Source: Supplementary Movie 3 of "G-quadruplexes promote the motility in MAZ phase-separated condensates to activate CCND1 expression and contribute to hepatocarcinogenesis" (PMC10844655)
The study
MAZ is a DNA-binding protein with six zinc fingers. The authors test whether it forms phase-separated condensates, in the test tube and in cells, which parts of it matter, and how DNA structures called G-quadruplexes affect this.

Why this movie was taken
It is part of the comparison of MAZ fragments with the full-length protein, which is filmed in vitro in another movie. Here the protein is a truncated fragment, zinc fingers 3-5 (ZF3-5), fused to mCherry (red), made in bacteria and purified. There are no cells. The standard droplet buffer contains 125 mM NaCl and 10% PEG 8000 as a crowding agent; the movie is not described as containing added DNA. Red objects are droplets containing the fusion protein. Single panel, red fluorescence only. White arrowheads are drawn on the frames; their meaning is not stated. Scale bar 25 µm. Frame interval and total duration are not stated, and no clock is printed.

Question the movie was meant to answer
How do droplets of this fragment behave over time, particularly when neighbouring droplets meet?

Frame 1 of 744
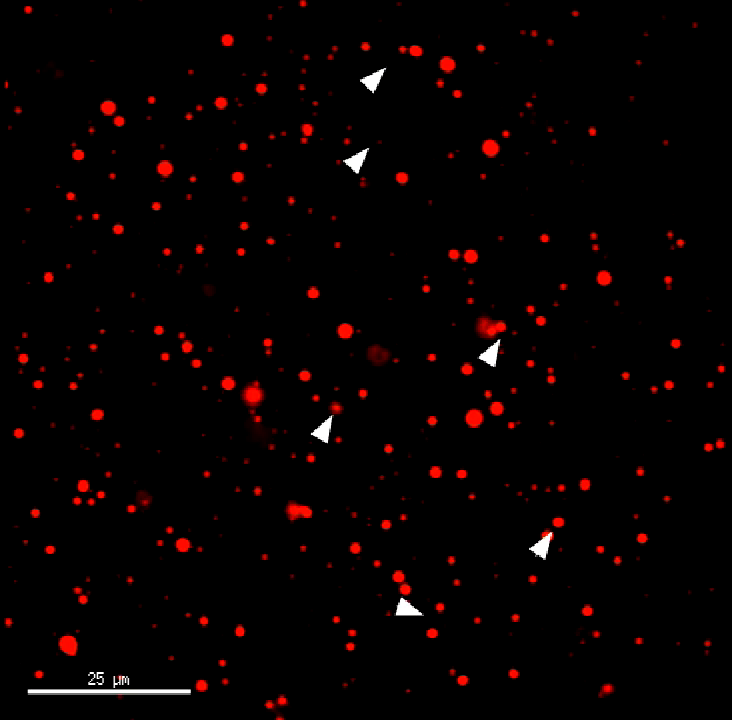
The ZF3-5 fragment of MAZ has already separated from solution when the movie opens: mCherry marks hundreds of protein-rich droplets, from barely resolved specks to bodies about 2-3 µm across, in a dark, protein-poor surround. Zinc fingers are small folds held together by zinc, rich in basic residues, and in MAZ they normally grip GC-rich DNA. Here, with no cells and no DNA described, condensation must rest on contacts between the proteins themselves, probably electrostatic and aromatic, helped by PEG, which crowds the protein and lowers the concentration needed to demix. mCherry could also contribute, and this movie has no tag-only control.

Most isolated droplets are round, as expected if surface tension shapes them, but roundness alone does not prove they are still liquid. The test comes at contact. Liquid droplets should join, form a neck and relax into one larger sphere, whereas gelled ones should stick as beaded clusters. Several candidates are already close or touching, including pairs near some arrowheads, a lumpy cluster and a large, slightly elongated droplet that may be a recent merger. Blurred bodies lie out of focus, so some apparent contacts may be overlaps at different depths. The wide range of sizes fits ongoing nucleation and growth, but one frame cannot show how they grew.

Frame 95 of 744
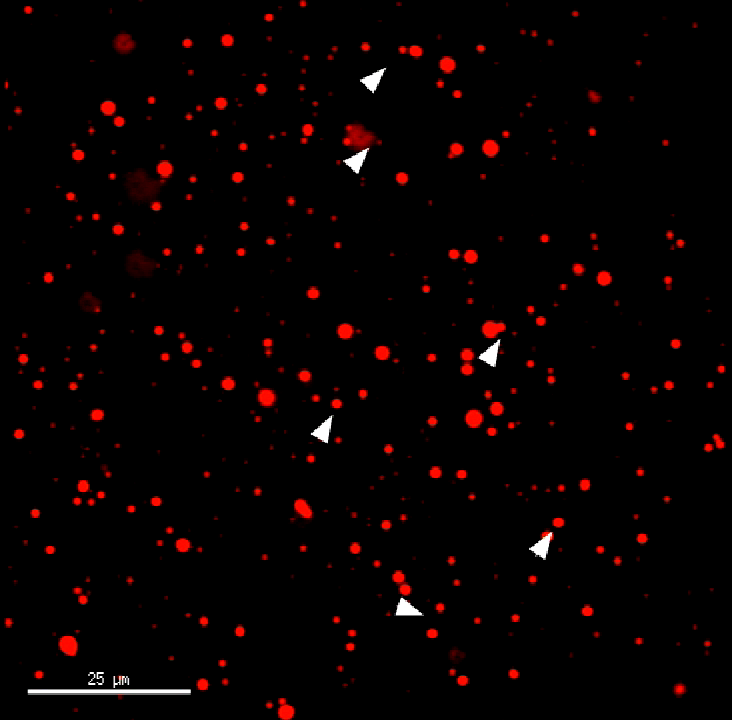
The ZF3-5 droplets are settling out of solution and collecting on a surface, probably the coverslip, because the protein-rich phase is denser than the buffer. Blurred mobile bodies sharpen into round droplets and then stay put, while most earlier ones hold their positions. The new droplets therefore arrive already formed rather than nucleating here.

Landing also brings droplets into contact, and joining looks slow or incomplete. One settles against a small neighbour at an arrowhead early in the interval, and the two still form a lopsided doublet now. The lumpy cluster, partly a blurred droplet at the start, has become a single elongated body, consistent with partial coalescence, but has not rounded up. The large elongated droplet has not relaxed either, which weakens my suggestion that it was a fresh merger. High viscosity, partial gelation or pinning to the surface could each explain this. Without a frame interval, I cannot convert the delay into a viscosity.

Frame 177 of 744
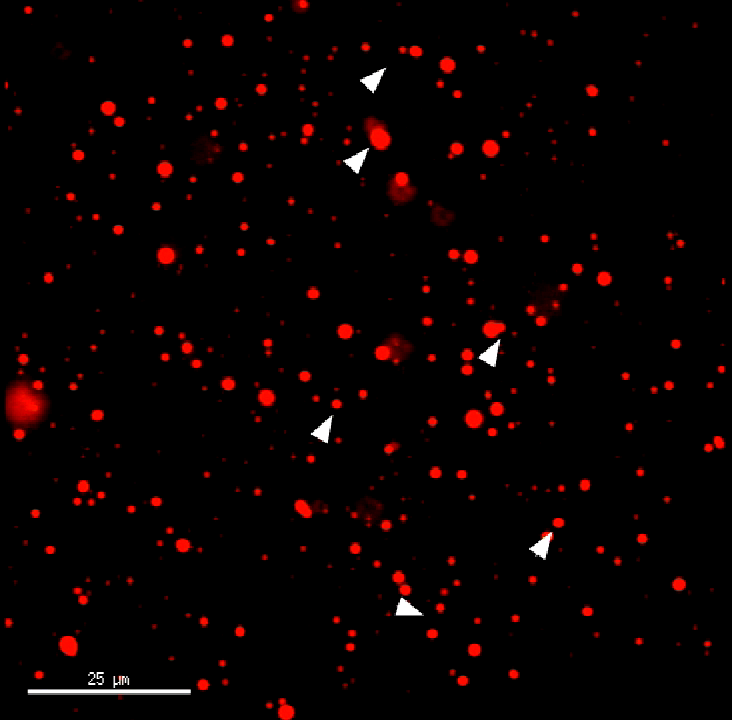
The ZF3-5 droplets now give their first good evidence of liquid behaviour: one settling droplet comes into focus just beside a small resident about 1.2 µm across, shifts onto its position, and within a few dozen frames the two become a single round body of about 2.8 µm that then stays put. That is what surface tension should produce if protein can flow between them, although a larger droplet masking a smaller one is hard to exclude. My earlier emphasis on slow or incomplete joining was therefore too general.

Contact does not guarantee fusion. Another mobile droplet seems to overlap a resident, then blurs again and leaves it unchanged, perhaps having passed above it or failed to drain the buffer between them. Some visitors thus drift off rather than land.

By one arrowhead, a large droplet has settled and a second droplet now overlaps it, but the second is blurred while the first is sharp, so the two probably lie at different depths. The lopsided doublet shortens slightly, from about 3.7 to 3.5 µm, and its waist fills, so protein may still be flowing there. The elongated droplet has not rounded, so surface pinning or differing droplet material may hold some shapes.

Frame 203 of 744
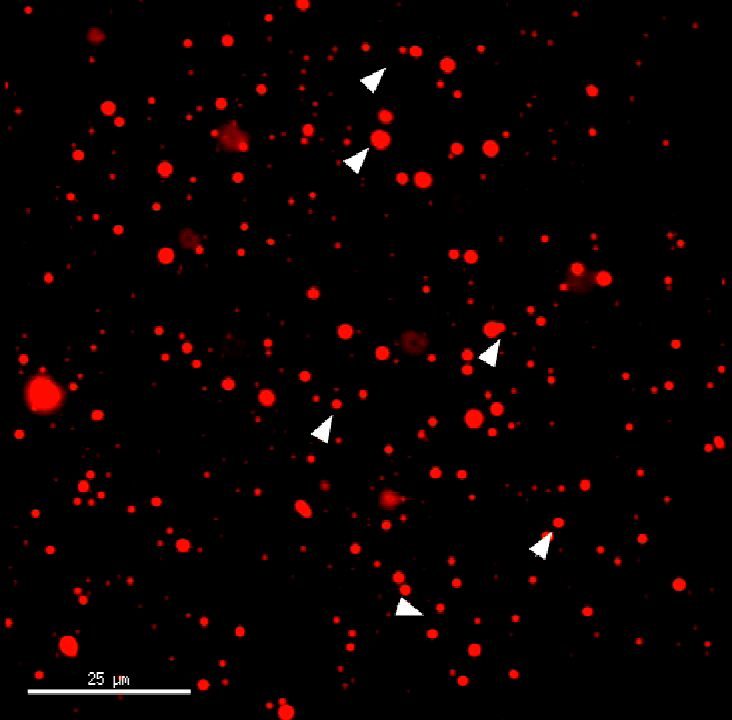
The suspended ZF3-5 droplets are being carried by a slow flow in the buffer while they sink. Blurred droplets across the field shift the same way by a few micrometres, which attraction between neighbours or Brownian motion alone would not produce, while residents stay anchored. Flow therefore probably sets many of the encounters.

Two arrivals show that overlap is not fusion. The blurred droplet over the large one by an arrowhead slides off, sharpens and comes to lie beside it, with a dark gap between them, as expected if they had been at different depths. A little further on, another lands next to a resident it had overlapped.

The better candidate is the largest droplet so far, about 5 µm across, which drifts over a small resident until the resident can no longer be told apart. It may have absorbed it, but its brightness could simply hide it. The lopsided doublet persists, so some joined shapes still relax very slowly, if at all.

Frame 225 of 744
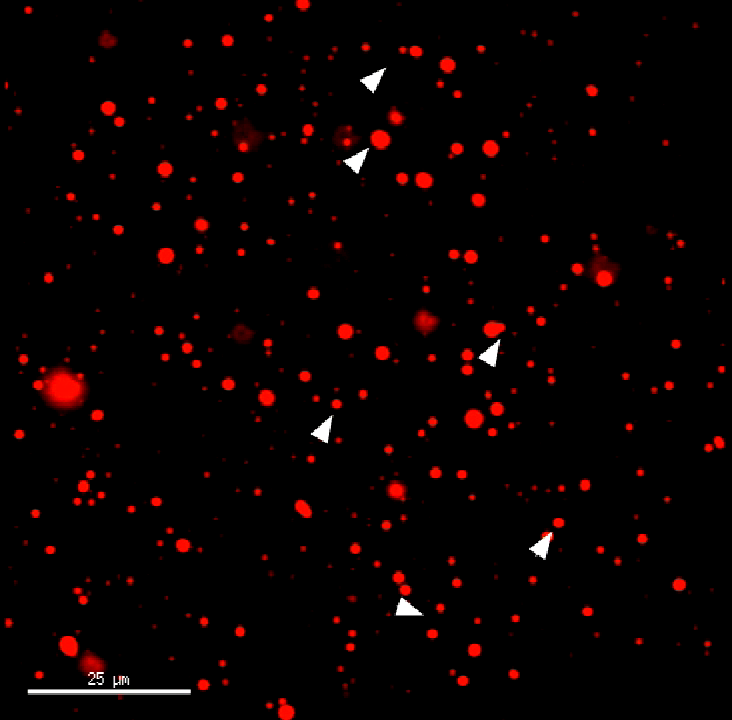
The ZF3-5 droplets mostly pass one another without fusing in this interval. The largest droplet drifts about 3 µm with the flow, and the small resident beneath it reappears behind it, so I was wrong to suggest it may have been absorbed. It was only masked. The large droplet now covers other residents, and blurred droplets elsewhere pass over residents that keep their shape. A film of buffer or a gap in depth probably keeps the two layers apart, so these passes say little about whether touching droplets could merge.

Settling is also less final than I said. The droplet I described as landing beside the large one at an arrowhead blurs and moves about 1.5 µm farther away, so it was never firmly anchored. Mobile droplets brighten and dim repeatedly while residents stay sharp, which suggests vertical jostling on top of slow sinking. The lopsided doublet and the elongated droplet are unchanged, so rounding remains slow or blocked there.

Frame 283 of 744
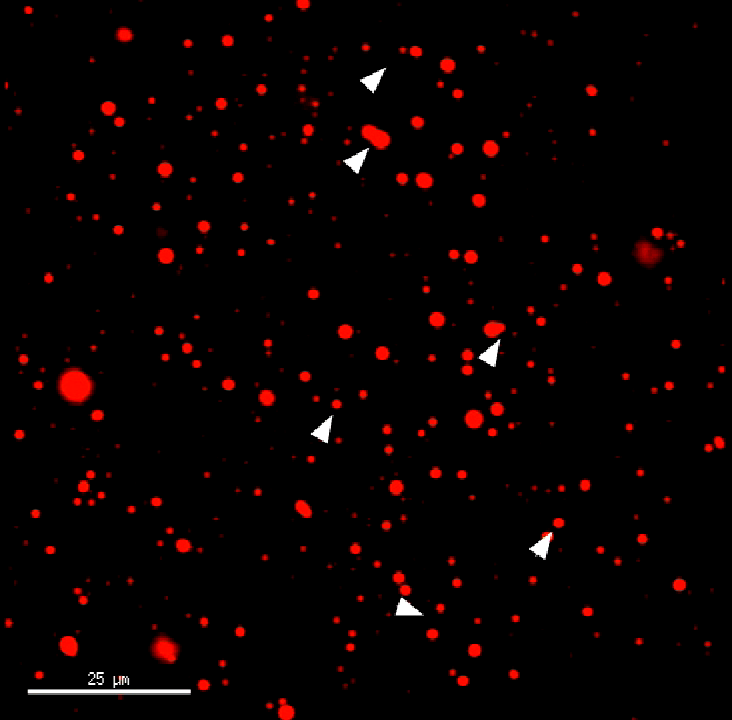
The ZF3-5 droplets give the clearest candidate for joining yet, beside the large anchored droplet at an arrowhead. A mobile droplet drifts in with the flow, passing over a small resident that remains, and jostles in and out of focus against the large one. Late in the interval it comes into focus, and the two form a broad-waisted doublet about 5 µm long with no dark gap. Because both are now in focus, this looks like real contact with a neck forming, though incomplete separation at this resolution remains possible. The doublet has not visibly rounded since, so later frames will show whether it relaxes or stays arrested.

Elsewhere the largest droplet sharpens early and then stays put, probably because it has reached the surface. A small resident is again hidden beneath it, but may only be masked. Two other droplets settle alone as spheres, while another drifts off a resident without changing it. The older doublet persists.

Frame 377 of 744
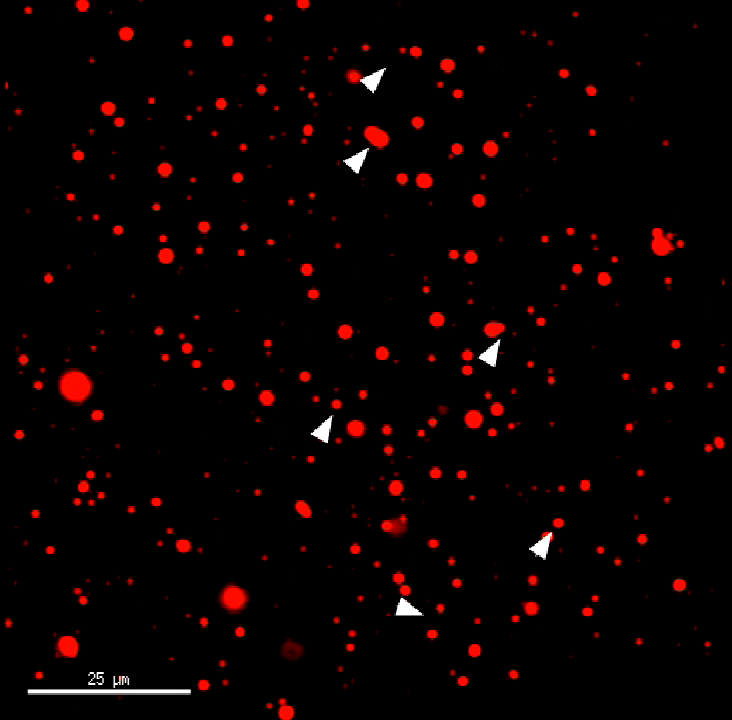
The ZF3-5 droplets at the upper doublet are now behaving as a viscous liquid: the broad waist fills in and the pair shortens from about 5.1 to 4.4 µm, becoming a smooth ellipsoid. Both bodies were in focus when they met, so surface tension drawing protein into the neck is a better explanation than overlap. Rounding is gradual and still incomplete, probably because of viscosity or drag from the surface.

Near the arrowhead left of centre, a small droplet settles early and stays about 1.9 µm across. A blurred visitor then drifts in beneath it, spreads over it as a halo and sharpens, and the two become one round body of about 2.7 µm at the same place. Its approach is visible, so this is arrival and probable merging rather than growth, although masking remains possible.

In the lower left corner, a visitor about 2.2 µm across reaches the large elongated droplet, leaves focus while only touching its edge, then sinks back against it as a halo that is merging into its outline.

Not every contact relaxes. Toward the right edge, a sinking droplet settles against a cluster of residents and remains lumpy. A large drifting droplet passes over residents that survive, then sharpens alone.

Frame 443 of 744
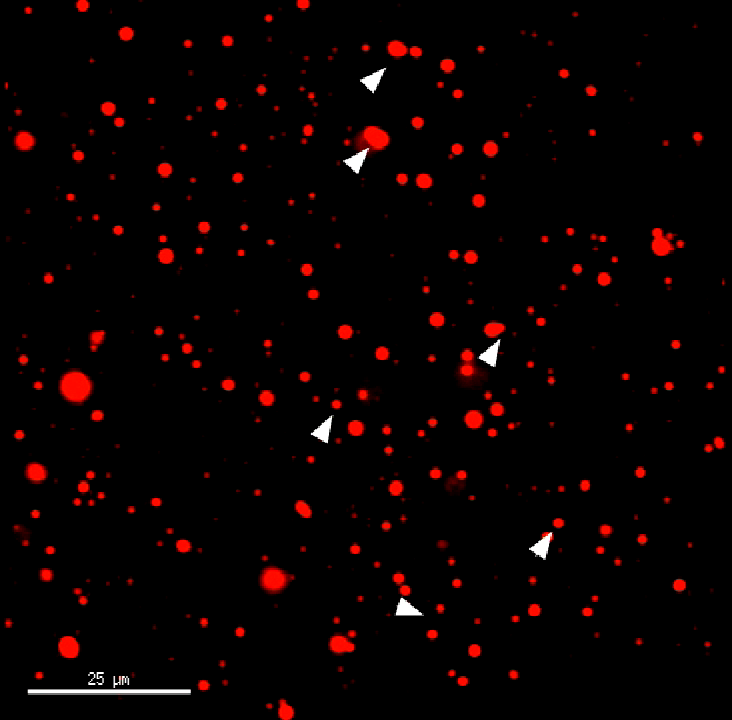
The ZF3-5 droplets keep settling, and a new candidate for fusion forms near the topmost arrowhead. A mobile droplet drifts in, fades and sharpens, then stops over a tiny resident. The two now form one slightly oval body, about 3.2 by 2.4 µm, beside a second resident that stays separate. Its abrupt stop and steady position suggest real contact, but the larger droplet could still be masking the smaller one. In the lower left corner, the halo beside the large droplet disappears at the start of the interval and the droplet is left wider and smooth, about 3.4 µm in mean diameter against 3.0 µm before its visitor came. That gain is close to the visitor's own volume, which fits fusion.

Other contacts remain unrelaxed. A sinking droplet low in the field meets a small resident and stays lopsided, while the lumpy right-edge cluster is unchanged. The upper ellipsoid shortens only slightly, and a blurred newcomer now overlaps it.

Sharpening does not prove landing: the large droplet in the lower left that was in focus last time blurs, travels about 6 µm and refocuses, so it was not firmly anchored.

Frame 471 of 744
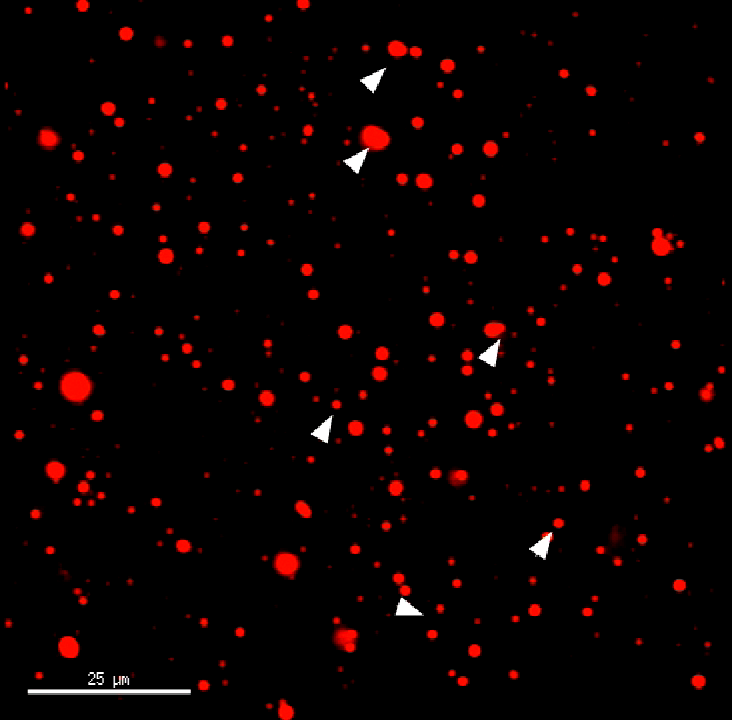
The ZF3-5 droplets show the best evidence so far of repeated fusion at the upper ellipsoid by its arrowhead. The blurred newcomer sharpens against its side, gives it a lumpy outline, then blends in, leaving one smoother, broader oval about 4.5 µm long. Larger size and loss of the bump together fit protein flowing across a neck under surface tension. The merged body is still oval and slightly soft-edged, so masking is not fully excluded.

The droplet low in the field blurs and shifts, uncovering residents beneath it, so I was wrong to treat its lopsided shape as unrelaxed contact. Another visitor, low of centre, sharpens over a resident and then blurs away, leaving it intact. Flow carries several large droplets about 3 µm past residents, while two sharp droplets leave focus altogether. One new arrival stops beside a resident without joining.

The topmost oval holds its position, favouring real attachment, but neither it nor the older elongated bodies round up, so relaxation remains slow or pinned.

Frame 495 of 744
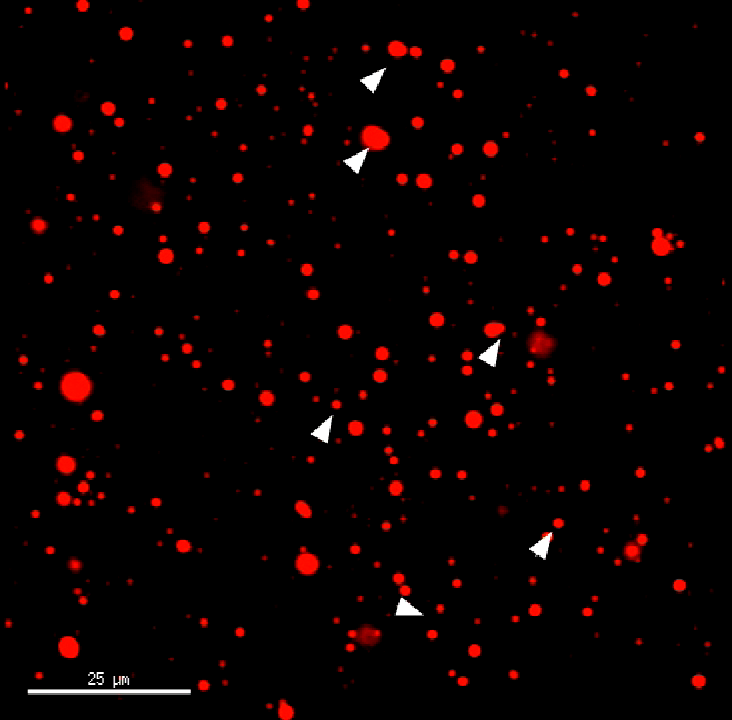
The upper ellipsoid of ZF3-5 protein stays joined, which strengthens the case that it took up its last visitor. Its soft edge sharpens while its broad outline and position hold, and no second droplet slides out as the masked ones did. It is still oval, so rounding remains slow or is held by the surface.

Most other encounters end as passes. Flow carries a large droplet low in the field about 3 µm sideways, straight over a tiny body that had been at its leading edge. The tiny body reappears behind it as a separate speck, so it was only covered, and the droplet comes to rest against another small resident with both outlines distinct. The visitor right of centre blurs away and leaves its resident intact, and another low in the field fades as residents emerge from beneath it.

New droplets still sink into view. One sharpens beside the left-hand group without clearly joining it, and a blurred one near the lower-right arrowhead now overlaps a resident. The older elongated bodies are unchanged.

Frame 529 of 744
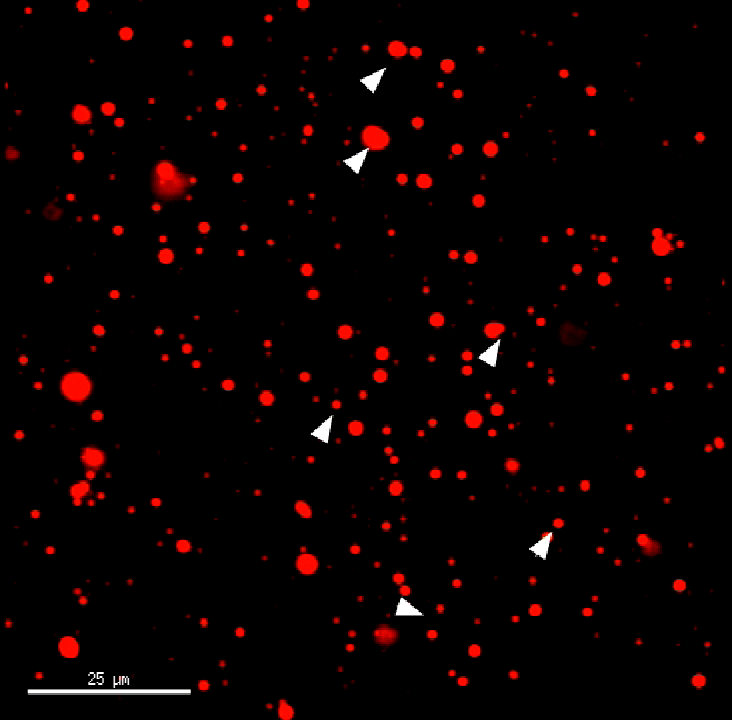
Flow keeps carrying the suspended ZF3-5 droplets past the anchored ones, and in the left-hand group it produces a partial fusion. A sharp droplet shifts about 3 µm to the side and touches two residents early in the interval, giving a notched, three-lobed body. By the end, the notch between the droplet and the central resident has filled and those two form one smooth oval, while the lower resident remains a separate lobe at its end. Filling of the notch without either partner sliding out is what surface tension should produce between liquid droplets, although saturated brightness could hide a little overlap. Just above, a larger droplet moves about 4 µm, blurs and resharpens close to another resident, which survives.

Elsewhere the encounters look like passes at different depths. The blurred droplet near the lower-right arrowhead crosses to the far side of its resident, leaving it intact. Toward the upper left, a large body brightens as it leaves one resident and overlaps another, which still stands out within the haze.

The upper ellipsoid rounds only slightly and the older elongated bodies barely change, so their relaxation is very slow or held by the surface.

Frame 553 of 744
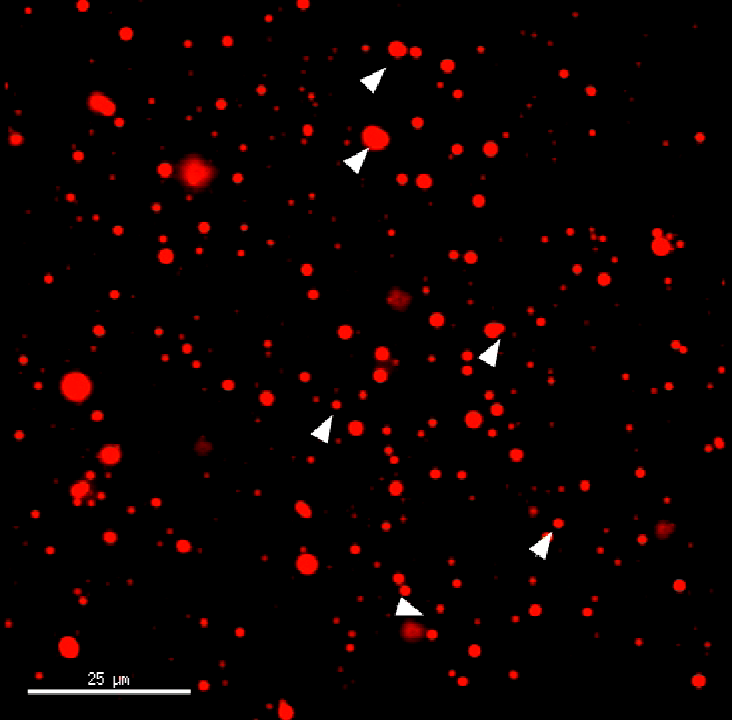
Flow brings two ZF3-5 droplets together in the upper left, the best new candidate for contact in this interval. A mobile droplet slides about 3 µm toward an anchored resident, first touches its outline while still soft-edged, then sharpens as the pair becomes one elongated body about 4-5 µm long. The missing dark gap and similar focus favour a neck forming between liquid droplets. However, the resident's end is still distinct and the mobile droplet was still shifting late on, so it may only be partly covering its neighbour.

The large hazy body nearby shows why caution is needed: it crosses from below one resident to its far side, about 4 µm, and leaves it round and intact. A blurred droplet near the right edge does the same.

Sedimentation continues, with a new droplet sharpening alone in the lower left. The joined oval in the left-hand group stays whole and in place, with the lower resident still a separate lobe, which fits partial coalescence better than simple adhesion. The upper ellipsoid is unchanged.

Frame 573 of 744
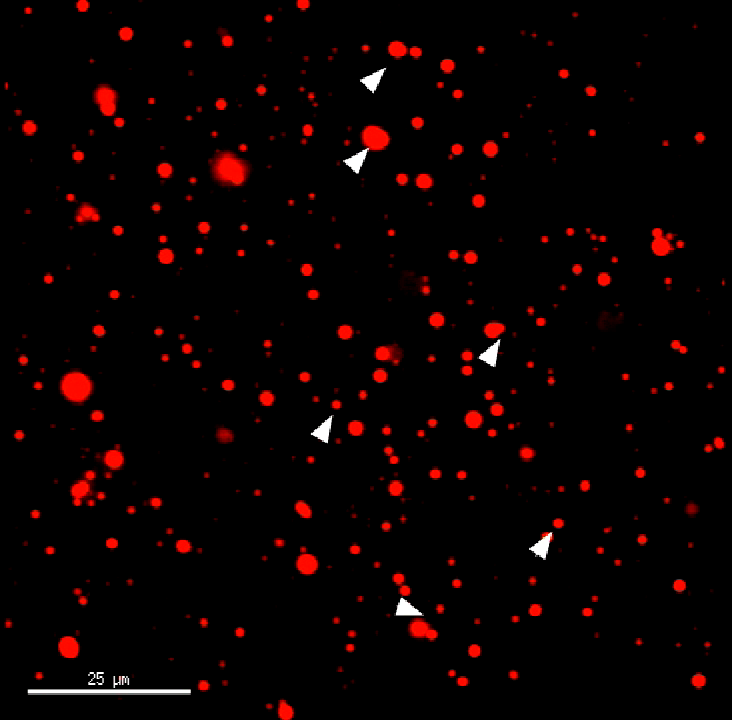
The upper-left pair of ZF3-5 droplets fails the fusion test for now, so I was wrong to favour a neck there. The mobile droplet shifts about 1-2 µm around its neighbour, which re-emerges round and the same size, before the two overlap again. They may be weakly adhering, or simply jostling at slightly different depths, but there is no sign that protein has flowed between them.

The large hazy droplet travels about 5 µm farther with the flow, dimming as it leaves focus and brightening again over another resident. Its earlier neighbour stays intact, so this new overlap is weak evidence of contact.

Beside the lowest arrowhead, a droplet almost fades out, then sharpens against a small resident to form an uneven doublet. This is the better contact candidate, though both lobes remain distinct. In the upper left, another droplet sinks between small residents that can still be resolved. The upper ellipsoid is only marginally rounder, and the joined oval in the left-hand group keeps its attached lower lobe, so relaxation there remains slow or pinned.

